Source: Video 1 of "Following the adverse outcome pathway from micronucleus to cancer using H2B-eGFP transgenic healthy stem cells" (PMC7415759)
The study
The authors made a stem cell line from koi carp brain (KCB, Cyprinus carpio haematopterus) that constantly expresses histone 2B fused to eGFP, and test whether it can be used to score chromosome damage, such as micronuclei, in living cells exposed to known genotoxins.

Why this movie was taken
It is part of the basic description of the cells under live imaging. It appears to be a single-panel overlay of brightfield (grey, cell outlines) and eGFP (green, H2B-labelled chromatin). Cells grow attached as a monolayer, normally at 26 °C. Blue arrows were added by the authors; their meaning is not explained. The treatment, if any, frame interval, total duration and scale are not stated for this file; the paper's time-lapse recordings ran for up to about 72 h.

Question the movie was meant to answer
How do the nuclei look and behave over time in living cells, including when cells move?

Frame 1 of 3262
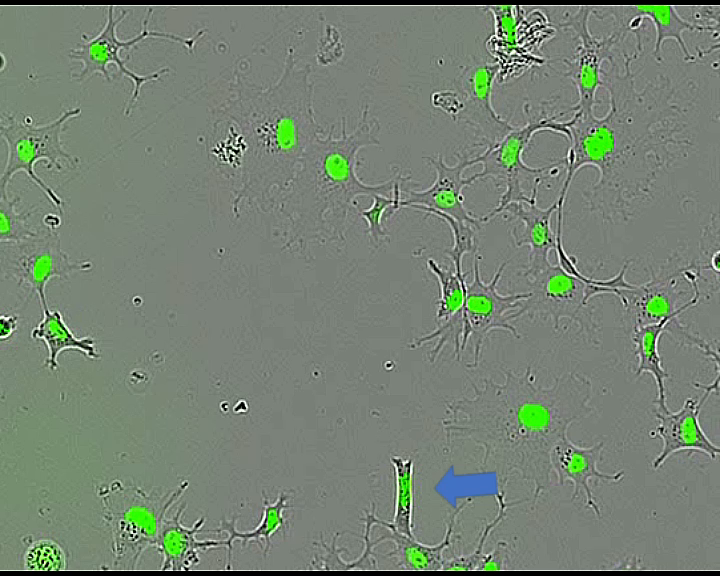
These koi carp brain cells build H2B-eGFP into their nucleosomes, so the reporter marks chromatin in every living cell and would follow it through interphase, mitosis, migration or death. Micronuclei, which form when chromosome fragments or lagging chromosomes are left outside the main nucleus, should appear as small separate H2B bodies. The movie asks how nuclei hold their shape and position while actin and microtubules, coupled to the nuclear envelope, reshape and move the cell.

The culture is sparse, and most cells are attached and in interphase: their chromatin fills smooth oval nuclei, with small unlabelled spots that are probably nucleoli, and I see no clear metaphase or anaphase figure. Some cells are stellate, with thin processes that touch neighbours; others have spread into very thin, ruffled sheets around larger nuclei, which could reflect flattening or higher DNA content. One spread cell has a lobed nucleus. Dark granules beside many nuclei are probably vesicles or lipid droplets.

The arrowed cell is a narrow column whose nucleus is drawn out along the same axis, suggesting that cell shape constrains the nucleus. A rounded cell with patchy, granular signal is possibly dying. Saturated label could hide fine chromatin detail, and one frame cannot show who is moving.

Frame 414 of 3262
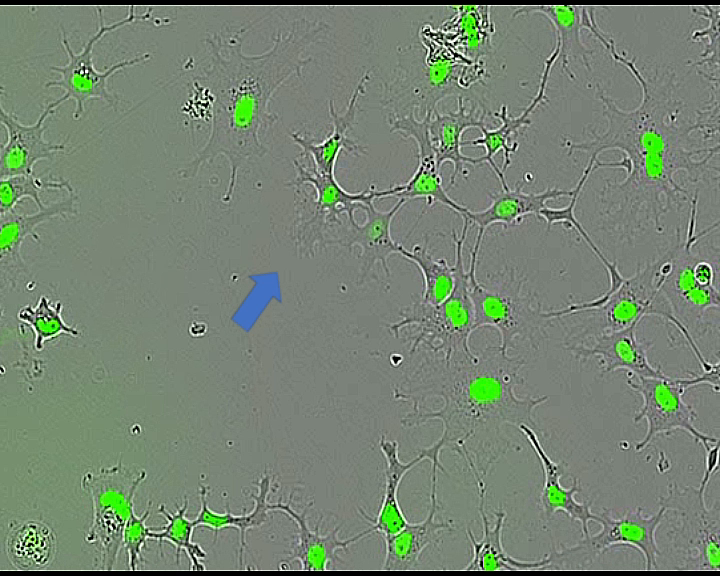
The culture is proliferating as well as moving, and H2B shows three cells segregating their chromosomes: one in the chain beside the large granular cell, then one in the upper network, last the newly arrowed cell. In each, the nucleus condenses into a compact block, two chromatin masses appear in one cell body, and a furrow divides it. The first two keep their branched processes and separate along the line of those processes, while the arrowed cell pulls in its wide sheet and rounds up on two remaining arms, as expected when adhesions are dismantled before mitosis. The daughters are already respreading, and I see no clear micronucleus beside them.

The first arrowed column has become a flask with a long process, and its nucleus has shortened at the base, supporting the idea that cell shape constrains the nucleus. Conversely, a small spindly cell has flattened and its H2B signal looks paler, probably because its chromatin is spread thinner.

The nucleus I called lobed now looks like two abutting nuclei in one undivided cell, probably binucleate after an earlier failed cytokinesis or fusion. A cell entering at the right margin has a similar pair of H2B lobes.

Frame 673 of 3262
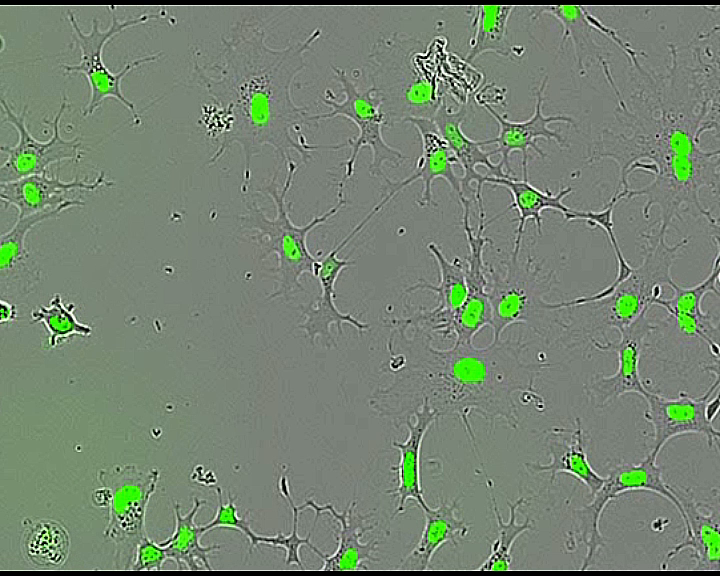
The newly divided cells are now dispersing. The two arrowed sisters, pressed together at the start, separate early: one moves back toward the network, while the other crawls into open space and grows branched processes. Their tips still seem to meet, so contact probably outlasts separation. The pale neighbour crawls the same way, drawing out a long, thin tether to the network, presumably because its rear adhesion releases more slowly than its front advances. It has narrowed again yet its H2B signal stays weak, so flattening alone probably does not explain the paleness; lower reporter expression is possible.

Nuclei travel with their cells as intact bodies and adapt to their shape. Along the lower edge and in the right-hand network, cells that become narrow columns have nuclei stretched along the same axis, probably by lateral cytoskeletal compression. The two abutting nuclei move together, supporting binucleation. I see no clear new division or micronucleus.

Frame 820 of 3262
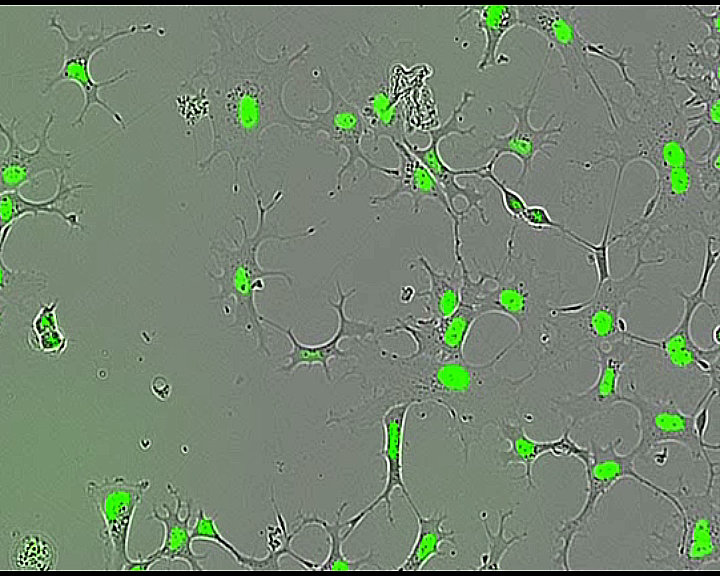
Two more cells divide late in this interval, and they handle adhesion differently. The isolated stellate cell at the culture's open edge pulls in its arms, becomes a smooth sphere around compact chromatin, then is cleaved by a furrow into two similar bodies, each with about half the labelled area. Blebs appear as it cleaves, so they fit cytokinesis better than death. The cell in the upper chain instead shrinks to a spindle while keeping its processes; its chromatin condenses, parts into two masses and then lies in two small bodies in line with the chain. Retained adhesions could orient the spindle, as proposed for other adherent cells. I see no clear micronucleus.

Migration continues elsewhere. The pale cell loses its long tether and extends a process to the margin of the large spread cell, its nucleus flattened along a new axis. In the lower network, a cell crawls away from its neighbour with its nucleus leading, while its granules fall behind into the stretched bridge, suggesting that nucleus and vesicles are positioned separately by the cytoskeleton.

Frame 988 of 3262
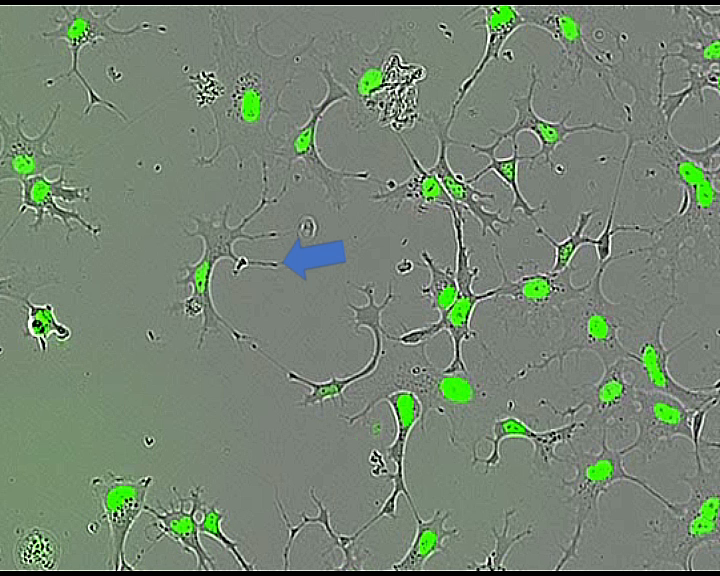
The chain division is now complete: the two small bodies move apart along the chain, stay joined by a thin bridge, then lose it, and each becomes an independent cell with branched processes and one granular, pale nucleus. Final separation probably comes from traction by the crawling daughters.

The doublet at the open edge behaves differently. Its halves, each with H2B, stay rounded, put out short blebs and stubs, and late on roll over one another into a compact refractile clump. Overlap of two slow-spreading daughters would look like this; failed cytokinesis or early death is not excluded.

The newly arrowed cell moves its body and nucleus away from the indicated side process, which stays anchored and thins. The dark body on it carries no visible H2B and had drifted in as free debris before sticking to the cell, so it is not a micronucleus. Its nucleus lengthens with the cell body, while the column cell's nucleus shortens where its cell widens, so nuclear deformation looks reversible. The binucleate pair again turns and travels together.

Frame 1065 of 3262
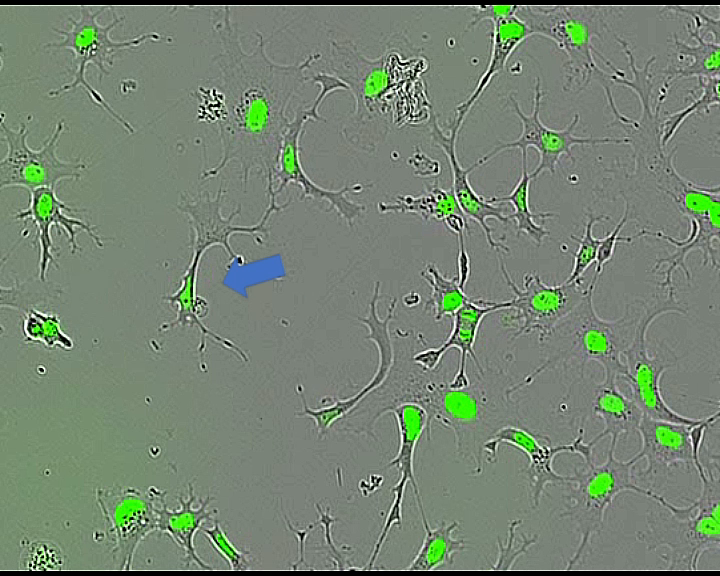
A cell in the central network divides, and H2B shows the chromosomes separating especially clearly. Its oval interphase nucleus loses its nucleolar gaps, condenses into a compact block and then a transverse band, probably the metaphase plate. In the current frame two parallel chromatin bars lie apart within one undivided cell, indicating anaphase before cytokinesis. Spindle microtubules presumably drive this separation, after cohesin cleavage. The cell never rounds up fully and keeps its branched processes. The bars separate roughly along its long axis, supporting my suggestion that retained adhesions help orient the spindle. I see no obvious lagging chromatin or bridge between them, the faults that can seed micronuclei, though fine strands could be missed.

The arrowed cell loses its thread to the pale cell, while its side process, with the debris still stuck to it, remains. As its body narrows, its nucleus tapers into the arrowed neck, still in one piece, consistent with lateral squeezing. At the open edge, the doublet's overlapping halves slide apart again, each with its own H2B mass, so they are probably two daughters that are slow to respread.

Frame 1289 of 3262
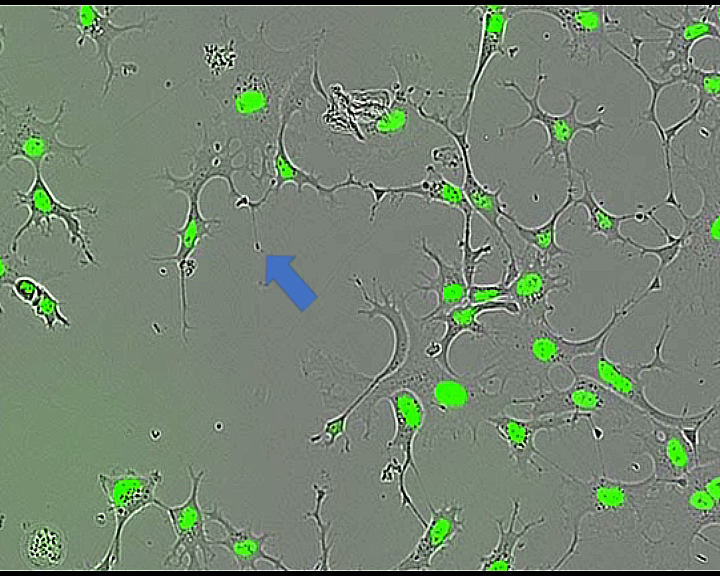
The central-network cell completes its division. Its two chromatin masses soon lie in separate cell bodies, so cytokinesis followed segregation promptly. Each daughter respreads between its old neighbours, and their nuclei lengthen as the cells narrow toward the adjoining spread cell. I see no H2B bridge or micronucleus, which fits a clean anaphase at this resolution.

The previously arrowed cell moves its nucleus away from the neck toward its tail, stretches it, then brings it back as a shorter oval. This suggests reversible pulling, probably by actomyosin and microtubule motors. The newly arrowed fine fibre leads from the debris on its side process to a fixed tip and carries no visible H2B, so it is probably a retraction fibre.

The large granular cell's nucleus swings around the refractile mass to its opposite side, narrowing and bending but staying whole, so the mass probably presses on it. Meanwhile, processes from the cell beside the arrowed one and the granular chain cell meet, linking the two groups. The open-edge doublet lines up as two bodies with a clear border between them, one H2B mass in each; one extends stubby processes, so both daughters have probably survived.

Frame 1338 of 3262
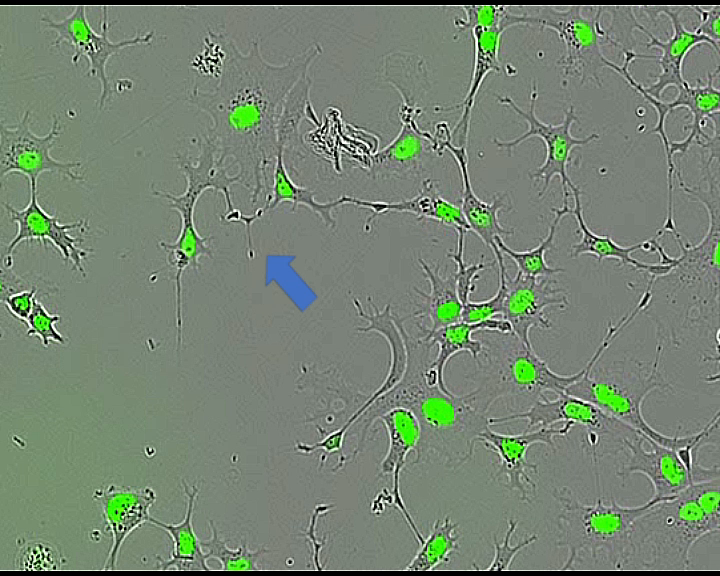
Adhesion turnover dominates this interval: cells trade processes for sheets, or the reverse, without a clear new division or micronucleus. In the lower-right network, the cell with the long, two-lobed nucleus loses its branched side process while its narrow body spreads into a thin sheet, probably through Rac- and Arp2/3-driven actin growth. Its nucleus stays whole and elongated. Its spread neighbour moves away from a distant contact, and the arm between them thins into a beaded strand, as expected for a tether under tension.

The large granular cell draws its nucleus and body away from the refractile mass, keeping only a narrow connection. The nucleus is again a smooth oval, which supports reversible compression and suggests that the mass lies outside the cell or is being left behind.

The open-edge daughters stay in contact and become more angular, with H2B in each. Slow respreading is under way.

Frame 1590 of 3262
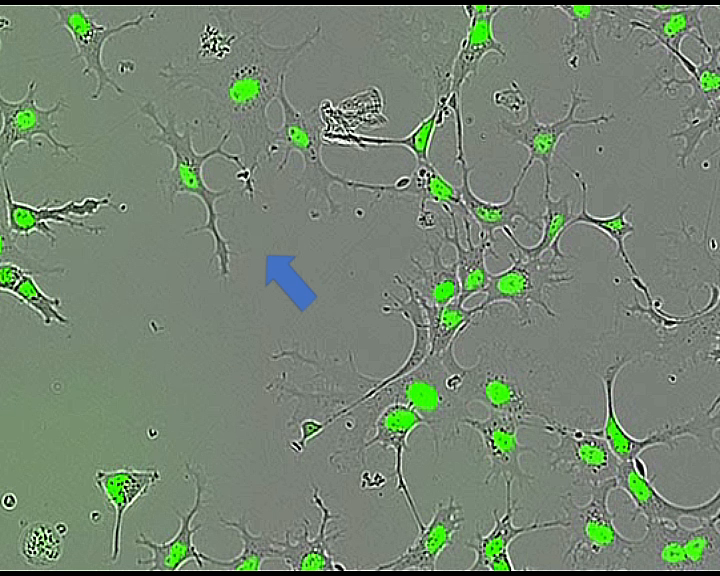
The two-lobed nucleus in the lower-right network now shows how closely it follows the cell's traction. Its cell turns and narrows into a taut strip, and the broad H2B body becomes a thin rod, up to about four times longer than wide, aligned with it. By the current frame the nucleus has moved back toward the cell base, shorter but still bent, leaving a nucleus-free neck. Lateral squeezing by actomyosin cables along the concave edges could explain this, with lamins resisting rupture. The neighbouring beaded tether breaks early and its cell end retracts quickly, stranding a fragment without visible H2B.

The large granular cell stays anchored to the refractile mass and pulls it into a tight strand, so its nucleus is wedge-shaped again. The cell near the arrow withdraws its long tail, stretches its nucleus and shortens it as the body widens, then extends a new branched process.

The two open-edge daughters elongate in line and extend longer processes, which settles that both survive; a border between them fits completed cytokinesis. I see no new mitosis or micronucleus.

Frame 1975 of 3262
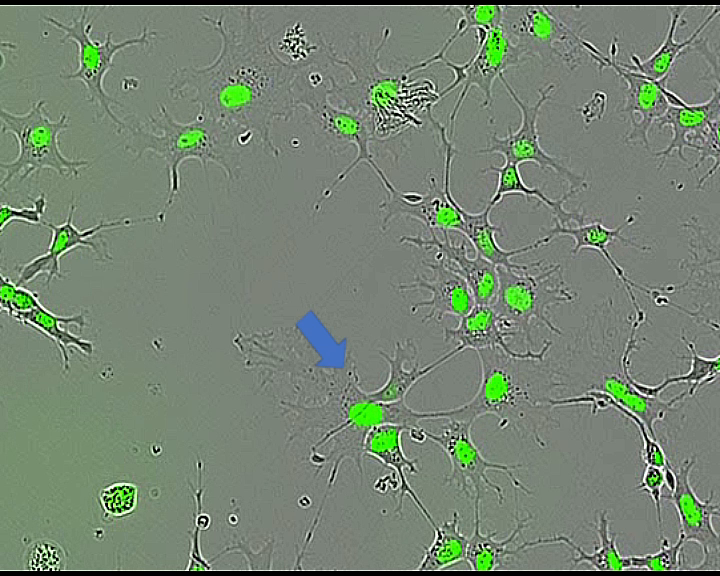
The culture now shows loss and renewal together. Early on, the large, isolated triangular cell abruptly pulls in its corners and tail, blebs, then swells into a round granular body with H2B label spread through it. It never respreads. It is probably dying; the blebbing suggests apoptosis, and the swelling that the nucleus and membrane then fail.

Three cells divide. At the open left edge, one H2B mass shrinks and splits into two halves that move apart. In the lower-right network, one cell forms a plate, then two parallel chromatin bars, and furrows without rounding up; a neighbour rounds up fully and cleaves shortly after. The rod-shaped nucleus again shows two lobes as it turns; without any mitotic figure, this is a persistent lobed or double nucleus, not unfinished cytokinesis. I see no clear micronucleus.

The pale cell pulls in its tail and crawls past the newly arrowed large cell, whose nucleus flattens between its neighbours. That nucleus rounds up as the large cell then moves into open space, stretching old contacts into taut arcs.

The large granular cell rejoins the refractile mass and spreads around it, probably after reeling in attached material by actomyosin traction.

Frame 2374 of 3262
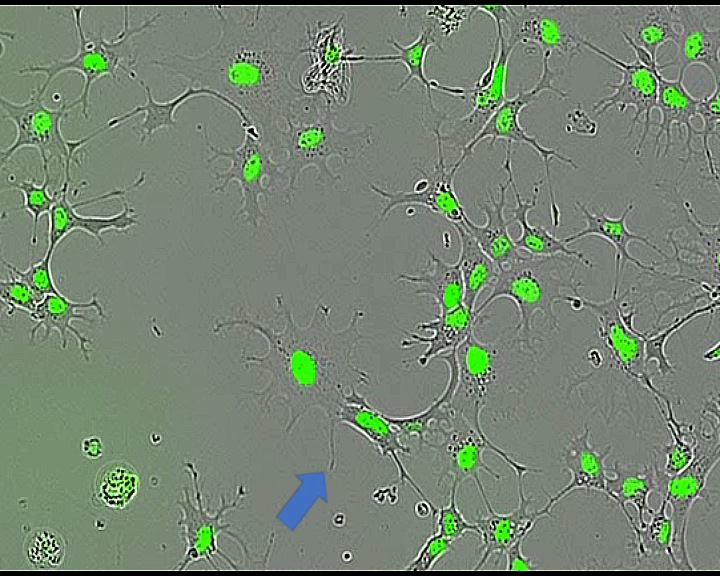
The arrowed neighbour shows a full cycle of nuclear deformation. As the large cell leaves it, its body contracts into a column and its nucleus becomes a rod, then shortens as the cell body broadens, consistent with actomyosin squeezing and elastic recovery. The large cell spreads over free substrate. The arrowed thread keeps its tip in place and shows no H2B, as a retraction fibre would.

Two cells divide at about the same time. The large granular cell flattens against the refractile mass, condenses its chromatin into a plate and separates two bars before a furrow forms; its daughters draw apart on a thin thread, one staying in the mass. In the lower-edge group, another H2B mass condenses and splits into two equal halves, which part and enlarge.

Beside the large spread cell, another cell's nucleus travels out along an arm, leaving a branched cytoplasmic body without visible H2B, still joined by that arm. Nuclear position and leading cytoplasm have become uncoupled.

The rounded granular cell swells without respreading, supporting death. The two abutting H2B masses never part, fitting a lobed or binucleate nucleus. I see no clear micronucleus.

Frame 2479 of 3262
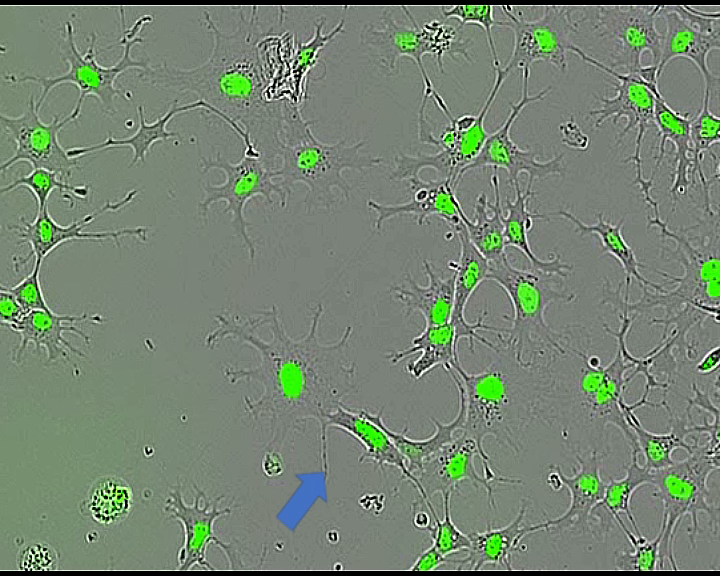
The two-lobed nucleus in the right-hand network again shows its parts. As the cell shortens and broadens, the compact, elongated H2B mass opens into two or three abutting lobes within one undivided body. I saw no metaphase plate or separating bars, so this is the same lobed or multinucleate nucleus rather than a division; relaxed lateral compression probably let the lobes spread.

A neighbouring stellate cell does the reverse: it narrows to a spindle, and its nucleus thins along the same axis. The sisters flanking the refractile mass lose their connecting thread, and the one inside emerges along its edge. In the upper network, the columnar nucleus shortens and widens. The small H2B-positive body beside it is the best micronucleus candidate so far, though engulfed debris or a neighbour's nucleus is possible.

At the far right, branched processes from two cells lengthen until they seem to meet. The arrowed process keeps its tip in place, so it probably remains anchored.

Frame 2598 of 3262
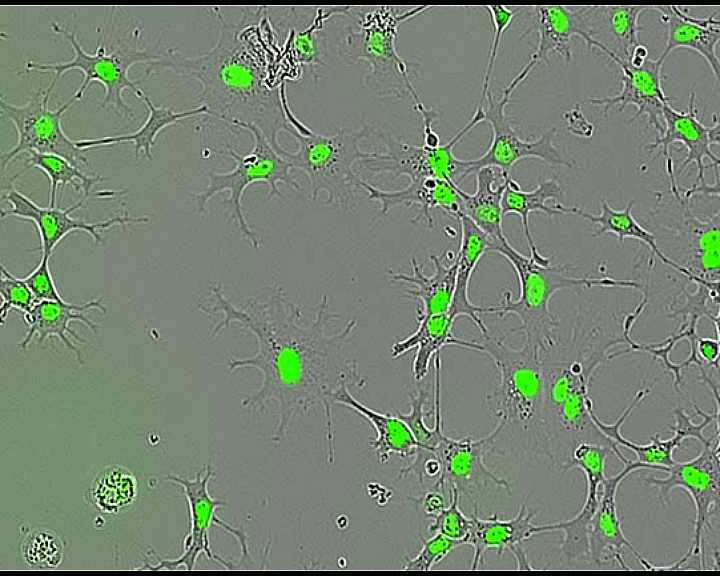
The network is rewiring under tension, and nuclei again relax when their cells change shape. The large spread cell moves toward its multilobed neighbour, and its arched connection to the chain is replaced by a straight, taut strand. Its multilobed neighbour keeps its H2B lobes abutting in one body, further evidence against division. The formerly arrowed cell's neighbour narrows at the front while its rod-shaped nucleus shortens into an oval near the rear, suggesting elastic recovery once squeezing eases.

A chain cell extends a long process that meets the branched strand at the culture's right; the strand then bends and thins, so traction is probably passing between them. It still shows no H2B.

A small granular body with faint H2B drifts across open space and lodges among the lower cells, so it is probably loose apoptotic debris. The micronucleus candidate in the upper network is no longer distinguishable; with such debris present, I trust that candidate less, although overlap with the nucleus could hide it. A refractile H2B-positive cell at the right edge becomes rounder; it could be dying, mitotic or loosely attached.

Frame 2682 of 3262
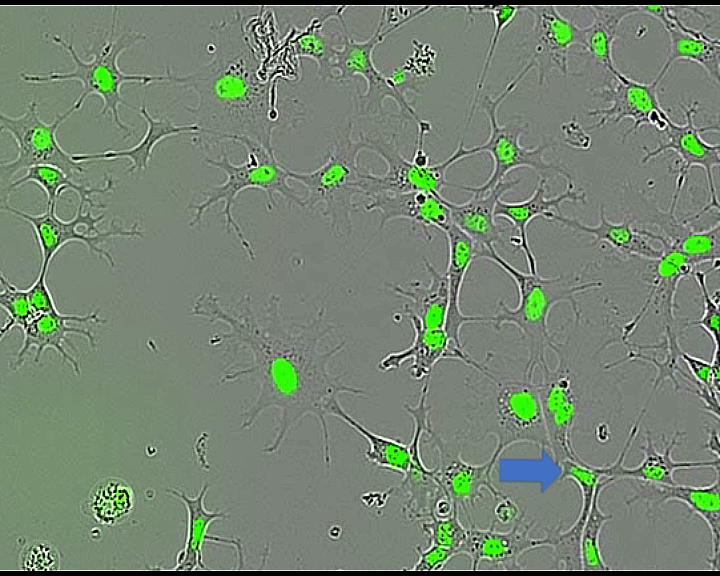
The network keeps trading contacts. The arrowed cell turns: its upright nucleus tilts and tapers along the strand it joins, staying whole, so the nucleus probably follows the new axis of actomyosin tension. The thick strand between the refractile mass and the cell below holds until late, then is replaced by a short knobbed stump, as expected when a tensed tether releases and recoils. A chain cell's long process withdraws from the H2B-free branched strand at the culture's right, which gains contact with a process from the arrowed cell's group.

At the far right, two abutting nuclei slide past each other and part, the lower one moving into a body with its own tail; two overlapping cells is likelier than a binucleate one. The rounded refractile cell elongates and respreads, arguing against death.

A small, faint H2B body drifts in from beside the refractile mass, slips past the nucleus near the upper granules and reappears on its far side. It brings no cell body with it, so it is probably loose chromatin-containing debris, not a daughter. The multilobed nucleus stays together.

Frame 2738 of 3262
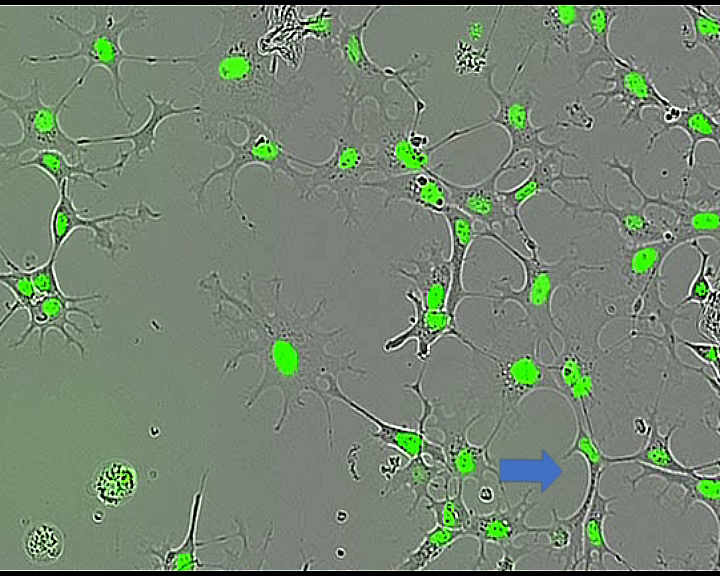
The arrowed cell keeps realigning with its strongest pull. The strand to the multilobed neighbour straightens into a clear, taut link while its nucleus turns steadily from oblique to nearly upright, staying whole; the field also drifts, so I read direction rather than distance. The multilobed cell meanwhile broadens from a column into a thin sheet, which reaches toward the H2B-free branched strand. Its lobes shift but remain abutting in one cell, again fitting a lobed or multinucleate nucleus.

At the far right, the two abutting nuclei part widely, strengthening the two-cell reading. The lower one loses its early notch and becomes a broad oval, probably as squeezing eases.

The small, faint H2B body in the upper network passes the chain's strand and goes on across open space, alongside and then beyond a loose clump of granules. Its steady passage without processes fits loose apoptotic material. I see no clear new mitosis or micronucleus.

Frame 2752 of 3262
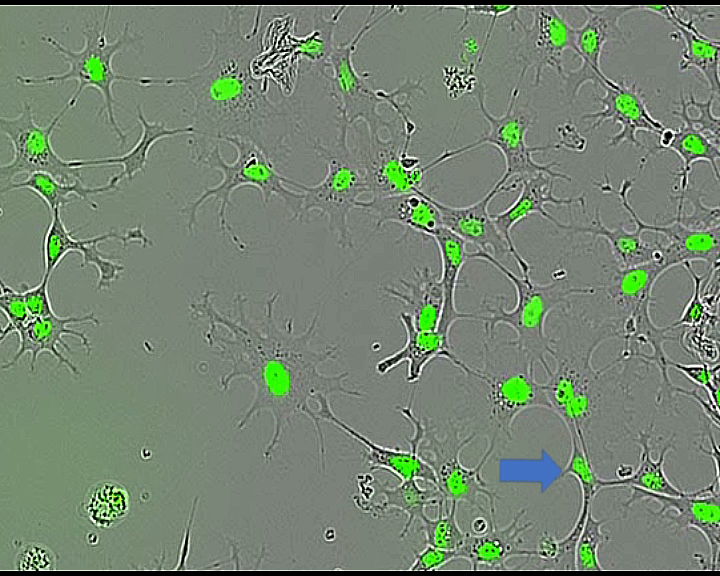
Adhesion and tension in the network are largely steady over this short interval; most of the displacement is shared by the whole field and is not migration. The arrowed cell keeps its taut strand to the multilobed neighbour and its side link to the stellate cell. Its nucleus stays whole and nearly aligned with the strand, suggesting that cytoskeletal pull and nuclear resistance are close to balance. The multilobed cell's nuclear lobes remain abutting.

The clearest local change is in the left-hand chain, where one cell's broad branched process becomes a distinct fork as its lower branch lengthens into open space, probably by actin polymerisation, while the nucleus stays in the narrow cell body.

In the upper chain, the nucleus beside the dark inclusion shows a small, granular H2B-positive patch at its edge, clearer than before. It could be a nuclear lobe, engulfed debris or a micronucleus; overlying granules prevent me from deciding. I see no mitosis.

